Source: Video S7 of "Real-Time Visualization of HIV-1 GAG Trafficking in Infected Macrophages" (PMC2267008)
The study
The authors put a small tetracysteine tag in the matrix domain of Gag, the HIV-1 structural protein that drives particle assembly, within a full-length viral clone. They use it to follow Gag in primary human monocyte-derived macrophages.

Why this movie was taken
It is the live-cell part of the work, filming an infected macrophage among uninfected cells. Macrophages were infected with VSV-G-pseudotyped NL4-3/MA-TC virus, labelled 48 h later for 5 min with FlAsH, a dye that fluoresces green when it binds the tag, and washed. Uninfected Jurkat T cells were then added. The field holds one infected macrophage, uninfected macrophages and Jurkat T cells; the frames carry no cell labels. Green is Gag; the blue image showing cell outlines appears to be transmitted light (not stated). Single panel, 14 frames, widefield deconvolution microscope, 37°C and 5% CO2. The matching figure counts time from 40 min after T-cell addition; the movie's frame interval is not stated, and no clock or scale bar is visible.

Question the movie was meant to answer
Where is Gag in a living infected macrophage in the presence of other cells, and does its distribution change over time?

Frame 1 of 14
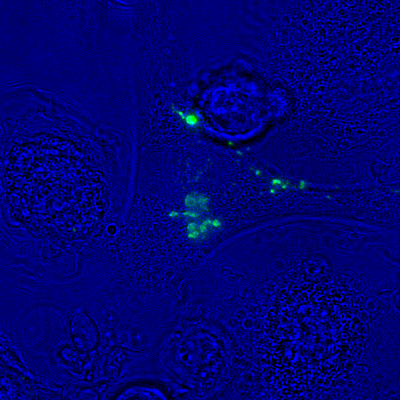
The infected macrophage has already sorted its Gag into several separate pools, one of them pressed against a neighbouring cell. HIV-1 Gag is made in the cytosol, binds membrane through its myristoylated matrix domain and multimerises into budding particles. In macrophages, other work finds much of it in virus-containing compartments, tetraspanin-rich membranes that look internal but can be continuous with the plasma membrane (PMC3751737); in one study about a third were connected at a given time (PMC3726685). Because FlAsH was given as a brief pulse and washed out, the signal should mainly follow Gag that existed at labelling, so later changes should mostly reflect movement, clustering or loss rather than new synthesis.

Here, Gag fills a cluster of blob-like and partly ring-shaped structures in the cell's central region, as expected if it lines or fills vacuole-like compartments. Smaller puncta scatter between this cluster and the contact, and others follow the cell's curved free margin where it leads into an extension. The most intense accumulation, with a short trail of puncta, lies at the edge of a rounded cell, probably an added T cell. Its trail lies over a patch of granular, probably macrophage, cytoplasm. This could be Gag gathered at a contact, as in virological synapses, but one frame cannot separate that from chance overlap. The large, granular neighbours, probably uninfected macrophages, are almost unlabelled. The test is whether these pools exchange Gag or the contact-side one persists.

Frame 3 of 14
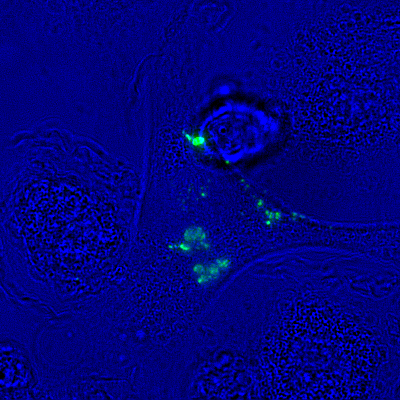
The infected macrophage keeps its Gag in the same separate pools, while the T cell moves against the most intense one. The T cell stretches over the row of puncta, then rounds up again, yet the accumulation stays at its edge with its short tail. Persistence through that reshaping makes a real contact more likely than chance overlap, though it proves neither adhesion nor a synapse. No Gag visibly spreads into the T cell.

The central compartments are less static: the lower group pulls steadily away from the upper one, their centres about 1.5 times as far apart as at the start, even after allowing for the shift of the whole field. Most likely, motors or cell-shape change are repositioning vacuole-like membranes that already hold Gag. Both groups also draw away from the contact-side pool, which holds its place. No obvious stream of Gag links these compartments to the contact, but slow sampling could miss fast carriers.

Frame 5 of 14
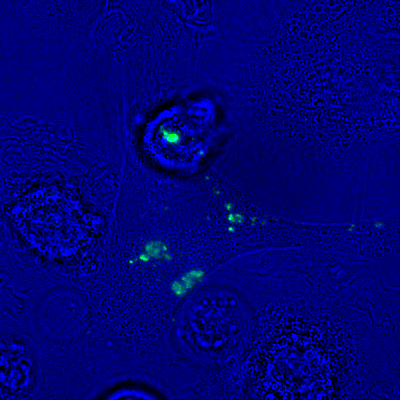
The T cell changes position over the infected macrophage's brightest Gag pool without visibly carrying it off. It first shifts so that the accumulation sits at its lower rim, then moves over it. Gag now appears inside the T cell's outline, but this probably means that the cells overlap: the accumulation keeps its compact shape and short tail, and a separate punctum is covered too, with similar spacing. The pool is therefore most easily explained as macrophage-anchored. Uptake cannot be excluded without depth, and the moving boundary weakens the case for a fixed synapse.

Deeper in the macrophage, the two compartment groups separate further. The lower one draws into a compact, elongated mass along the concave margin, after a granular round cell moves up nearby. Local shape change or organelle transport could cause this.

The scattered puncta between the compartments and the contact largely vanish early in the interval, while others far along the extension brighten. In that same step every Gag pool dims by roughly 15–30%, so a shift in focal plane probably explains both better than Gag moving from one place to the other. Fusion or transport could still contribute; no carrier is seen linking them.

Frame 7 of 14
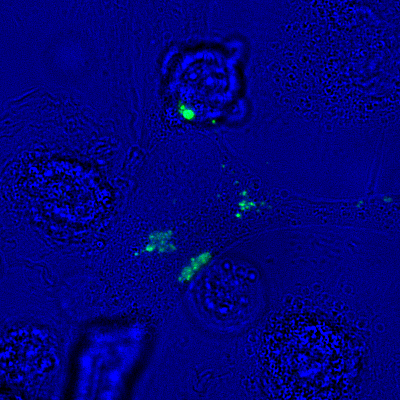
The T cell draws most of its body off the infected macrophage's brightest Gag pool but still overlaps it at the rim. The accumulation and nearby punctum stay behind as a pair as the T cell moves outward and changes shape, which strengthens the case that the macrophage anchors this pool. Granular, probably macrophage, cytoplasm is exposed again on its outer side. No obvious Gag leaves with the T cell, although transfer of a few dim particles could be missed.

Early in the interval, the central compartments and the cluster nearest the extension shift together, away from the contact-side pool; after that the pattern is nearly fixed. This suggests that cell-body movement or stretching carries Gag-bearing membranes along, rather than Gag being exchanged between pools. The lower compartment flattens further as the granular round cell slides alongside it, consistent with local deformation.

Another cell, probably a T cell, approaches the macrophage's opposite side without visible Gag gathering there.

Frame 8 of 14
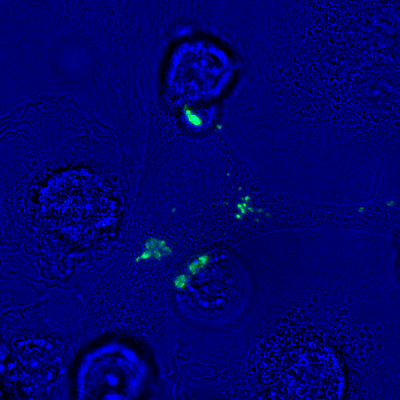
The T cell draws its body outward and rounds up, but a small lobe still seems to surround the macrophage's brightest Gag pool. If that lobe is its trailing uropod, a T-cell protrusion that in other work on infected T cells takes part in virological synapses (PMC2965768), the T cell may be tethered there. A macrophage bulge would look similar. The pool stretches into a short bar, possibly from pulling or fusion with its trailing puncta. It keeps its place beside the neighbouring punctum while the T-cell body moves away, still favouring a macrophage anchor. No Gag visibly enters the T-cell body.

Deeper in the macrophage, the lower compartment opens from one flat mass into two groups with ring-like outlines. The granular round cell moves against and partly across it, so pressure or local tension probably separates clustered vacuoles, although motors could too. The upper compartment and extension puncta mostly keep their arrangement.

The second T cell rounds up without Gag gathering beside it.

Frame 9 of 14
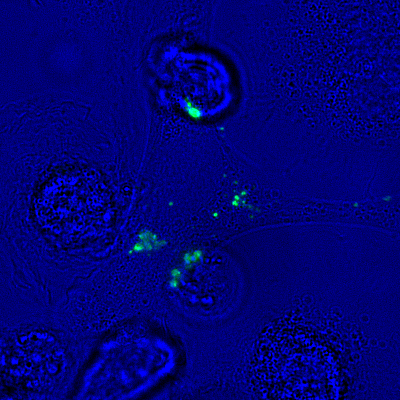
The T cell pulls its lobe back into its body, and its rim now meets the infected macrophage's brightest Gag pool. That it keeps returning to the pool after moving outward is consistent with a lasting tether, although adhesion itself is not visible. As the lobe disappears, the pool shortens again and its trailing puncta separate from it. That makes the bar at frame 8 look more like reversible deformation than fusion. The gap to the neighbouring punctum widens slightly, although the T cell is not pulling outward in this step, so movement of the macrophage's own membrane is the simpler explanation.

A bright punctum now sits alone between the extension cluster and the central compartments. It probably left the cluster's near edge, where a similar one is missing, making it the first candidate for a carrier moving between pools. One step cannot confirm its identity or destination, or a motor.

The lower compartments break into smaller groups beside the granular cell, while the upper one mostly moves with the field. The second T cell elongates with no Gag gathering beside it.

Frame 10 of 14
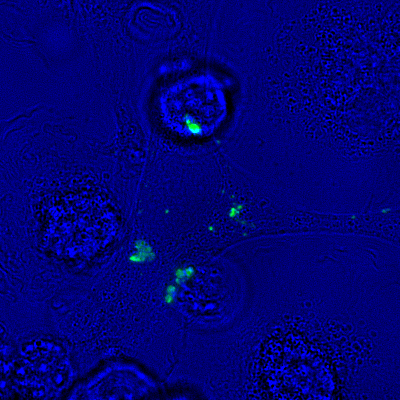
The T cell rounds up and settles slightly farther over the infected macrophage, so the brightest Gag pool lies well within its outline again. The pool keeps its place in the macrophage and stays compact, with its trailing puncta drawn in close, so overlap still explains this better than uptake, though depth is unresolved. The gap to the neighbouring punctum, which had widened, narrows a little. These small gap changes do not follow the T cell's moves consistently, so they are weak evidence for a mechanical link and do not show a synapse.

The lone punctum beside the extension cluster barely advances relative to it, weakening my case for a carrier in transit; it may have paused or been tethered. The lower compartments remain broken into small groups along the granular cell's edge and shift slightly away from the upper one, again suggesting local deformation. A few faint puncta also appear along the macrophage's margin facing a large granular neighbour, across the smooth region from the extension; new arrival and focus change look alike here.

The second T cell moves away with no visible Gag, so Gag does not gather wherever a T cell passes nearby.

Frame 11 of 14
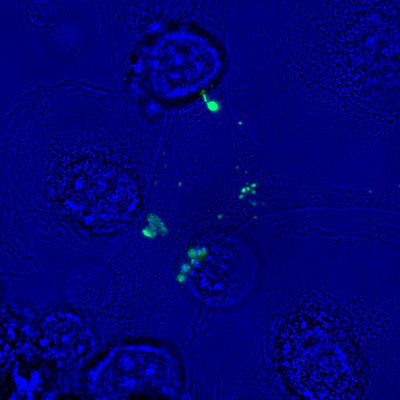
The T cell swings sideways and outward, uncovering the infected macrophage's brightest Gag pool and leaving it in granular, probably macrophage, cytoplasm. This again makes overlap a better explanation than uptake for frame 10. The pool is a compact round body, while its trailing puncta draw out into a thin strand reaching the T cell's rim. Gag-bearing membrane is probably being stretched at a contact, although the strand could simply have been hidden under the T cell. One much dimmer punctum lies just past the strand's tip. The gap to the neighbouring punctum widens again, but only slightly. No Gag clearly enters the T-cell body.

The lone punctum, which I thought had stalled, now lags behind the shift of the field, moving away from the extension cluster toward the central compartments. That revives the carrier idea, though it is dimmer and has not reached them. The extension cluster loosens into separate puncta, perhaps by local spreading or a focus change. The lower compartments now resolve as a chain of rounded bodies, supporting separate vacuole-like compartments; the upper one mostly follows the field.

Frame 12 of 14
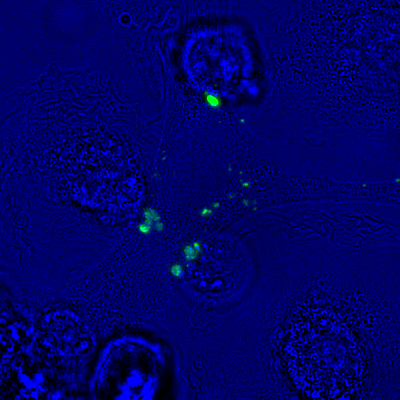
The infected macrophage now redistributes part of its small-puncta pool toward its centre. The extension cluster thins to a few scattered puncta and loses about half its signal, while a brighter, elongated group and a smaller punctum lie near the central compartments, well beyond what the field's shift explains. The gain there nearly matches the cluster's loss. Directed transport of Gag-bearing membranes, probably along microtubules, is the best explanation. This strengthens the carrier idea, but identities cannot be matched across one step, and no delivery is seen.

The T cell swings sideways across the macrophage's brightest Gag pool, yet its rim still meets it. This pivoting favours a tether at or near the pool. The strand seen before is gone and the pool is a compact oval, so the strand probably retracted, merged or became hidden. The dim punctum beyond it now lies at the T cell's lower margin, where neither cell can be assigned as its owner.

The chain of lower compartments resolves into two clumps with a gap between them, consistent with regrouping or fusion of vacuoles, or focus change. The upper compartment has more distinct lobes, and the granular body of a neighbouring macrophage, which has been closing in, now abuts its outer side.

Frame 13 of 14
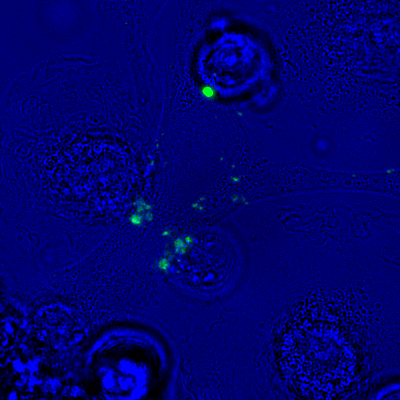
The infected macrophage's inward-moving puncta now appear to split. The elongated group near the central compartments stays roughly where the field's shift predicts, but breaks into three or four dimmer puncta. A new bright punctum lies between the upper and lower compartments. It may be a carrier that separated from the group and moved inward, which would extend the transport idea to the compartments' doorstep. A fragment shed from a compartment, or a body coming into focus, would look the same, and no fusion is seen. The remaining extension puncta largely keep their pattern, so inward movement is selective rather than a general sweep.

Faint Gag now bridges the two lower clumps, so their gap at frame 12 was probably not a complete separation; they may belong to one connected membrane network. More faint puncta line the margin facing the granular neighbour.

The T cell swings farther sideways, yet its rim still meets the brightest pool, which becomes rounder and stays macrophage-side. This again favours a persistent contact. The dim punctum near the pool now lies just inside the T cell's outline. It kept to the pool rather than following the T cell's swing, so macrophage Gag under the T cell explains it better than transfer, which cannot be excluded.

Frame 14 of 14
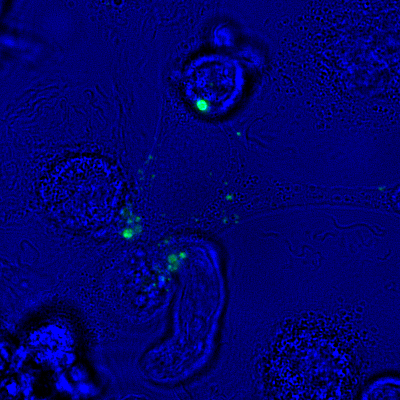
The infected macrophage's inward-moving Gag puncta fade without a visible delivery. The small group beside the central compartments shrinks to a dim spot, and the punctum between the compartments becomes a faint pair. Dispersal, fusion or focus change could explain this, so frame 13's "doorstep" step remains unproven.

A large elongated cell, possibly a T cell, now lies against the lower compartments, and the granular cell seems displaced sideways. The inner lower clump does not go with it but follows the field, so this Gag probably belongs to the macrophage rather than the granular cell. The outer clump gives way to a few puncta among granules; mechanical disruption is plausible, but so is a focus shift. Where the granular neighbour presses, the upper compartment loosens into separate bodies, one still bright, and faint puncta now line that margin.

The T cell moves back over the brightest pool, which stays compact and largely follows the field, again favouring overlap over uptake. The dim punctum, now well inside the T cell's outline, again stays near the pool instead of moving with the T cell, so it is probably macrophage Gag beneath, though transfer is not excluded. The gap to the neighbouring punctum widens even as the T cell moves inward, so outward tugging does not explain it.

Overall, small puncta and compartments rearrange, while one contact-side pool persists without demonstrated transfer.

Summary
The infected macrophage keeps labelled Gag in several pools that behave differently. Since FlAsH was pulsed, the changes mainly report redistribution of pre-existing Gag. Total signal falls by nearly half between frames 3 and 14, so fading and focus also contribute. Elapsed times cannot be given because the frame interval is unknown.

In frame 1, Gag occupies vacuole-like central compartments, small puncta toward an extension, and a bright pool at the edge of a probable T cell. By frame 7 the two compartment groups have separated, and both lie farther from the contact-side pool. The lower group flattens along a granular round cell, then breaks up and regroups through frame 12, probably through membrane remodelling and local deformation. The upper group comes to abut a granular neighbouring macrophage by frame 12 and loosens by frame 14. Extension puncta disperse, and some lie nearer the centre by frame 12, suggesting selective transport, but no carrier is followed to delivery.

The T cell repeatedly changes shape and position across the bright pool, yet that pool stays compact through frame 14, losing only its trailing puncta. It is probably macrophage-anchored and may be held near a lasting contact. No transfer is demonstrated; one dim punctum lies within the T cell's outline in frames 13–14, but it stays near the pool rather than moving with the T cell.

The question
The movie answers this partly. In the presence of other cells, Gag lies in central vacuole-like compartments, scattered puncta and one intense pool beside a T cell (frame 1). Its distribution does change: compartments separate (frames 1–7), the lower group remodels (frames 7–14), and extension puncta thin while others appear nearer the centre (frames 9–14). The contact-side pool persists throughout, although it is saturated, so gain or loss of Gag within it cannot be judged.

The movie does not show whether contact recruits Gag, because this pool is already present in frame 1. Nor can it show whether the compartments are internal or surface-connected, or exclude small transfers to the T cell. Only one infected macrophage is followed, and rates cannot be measured.

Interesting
1. The T cell repeatedly moves away from and back over the bright pool (frames 5–14), and a strand reaches its rim when the pool is uncovered (frame 11), suggesting a tether. Confidence is moderate, since chance overlap remains possible and the pool's distance to a neighbouring punctum does not follow the T cell's moves. Three-dimensional imaging with labelled T-cell membrane, and blocking LFA-1–ICAM-1 adhesion or Env–CD4 binding, would test it and show which cell holds the dim punctum.

2. The lower compartment follows the granular cell's edge and regroups beside it (frames 7–12), but its inner clump stays behind when that cell is displaced (frame 14). I favoured deformation, but a second contact could instead draw Gag compartments there. Confidence is high for the association and low for the cause. Contact with inert beads versus CD4-positive or CD4-negative cells, plus membrane-impermeant dye to test surface connection, could separate these. In other work an intact actin cytoskeleton keeps such compartments compact (PMC3751737), so imaging actin would also help.

3. Faint puncta appear from frame 10 and increase through frame 14 along the opposite side of the smooth central region, which may be the nucleus, while extension puncta thin. This could reflect redistribution around the nucleus, or Gag gathering where the granular neighbour presses. Confidence is low, because focus changes could reveal or hide puncta. Faster z-stacks with nuclear and microtubule labels, with and without nocodazole, would test it.

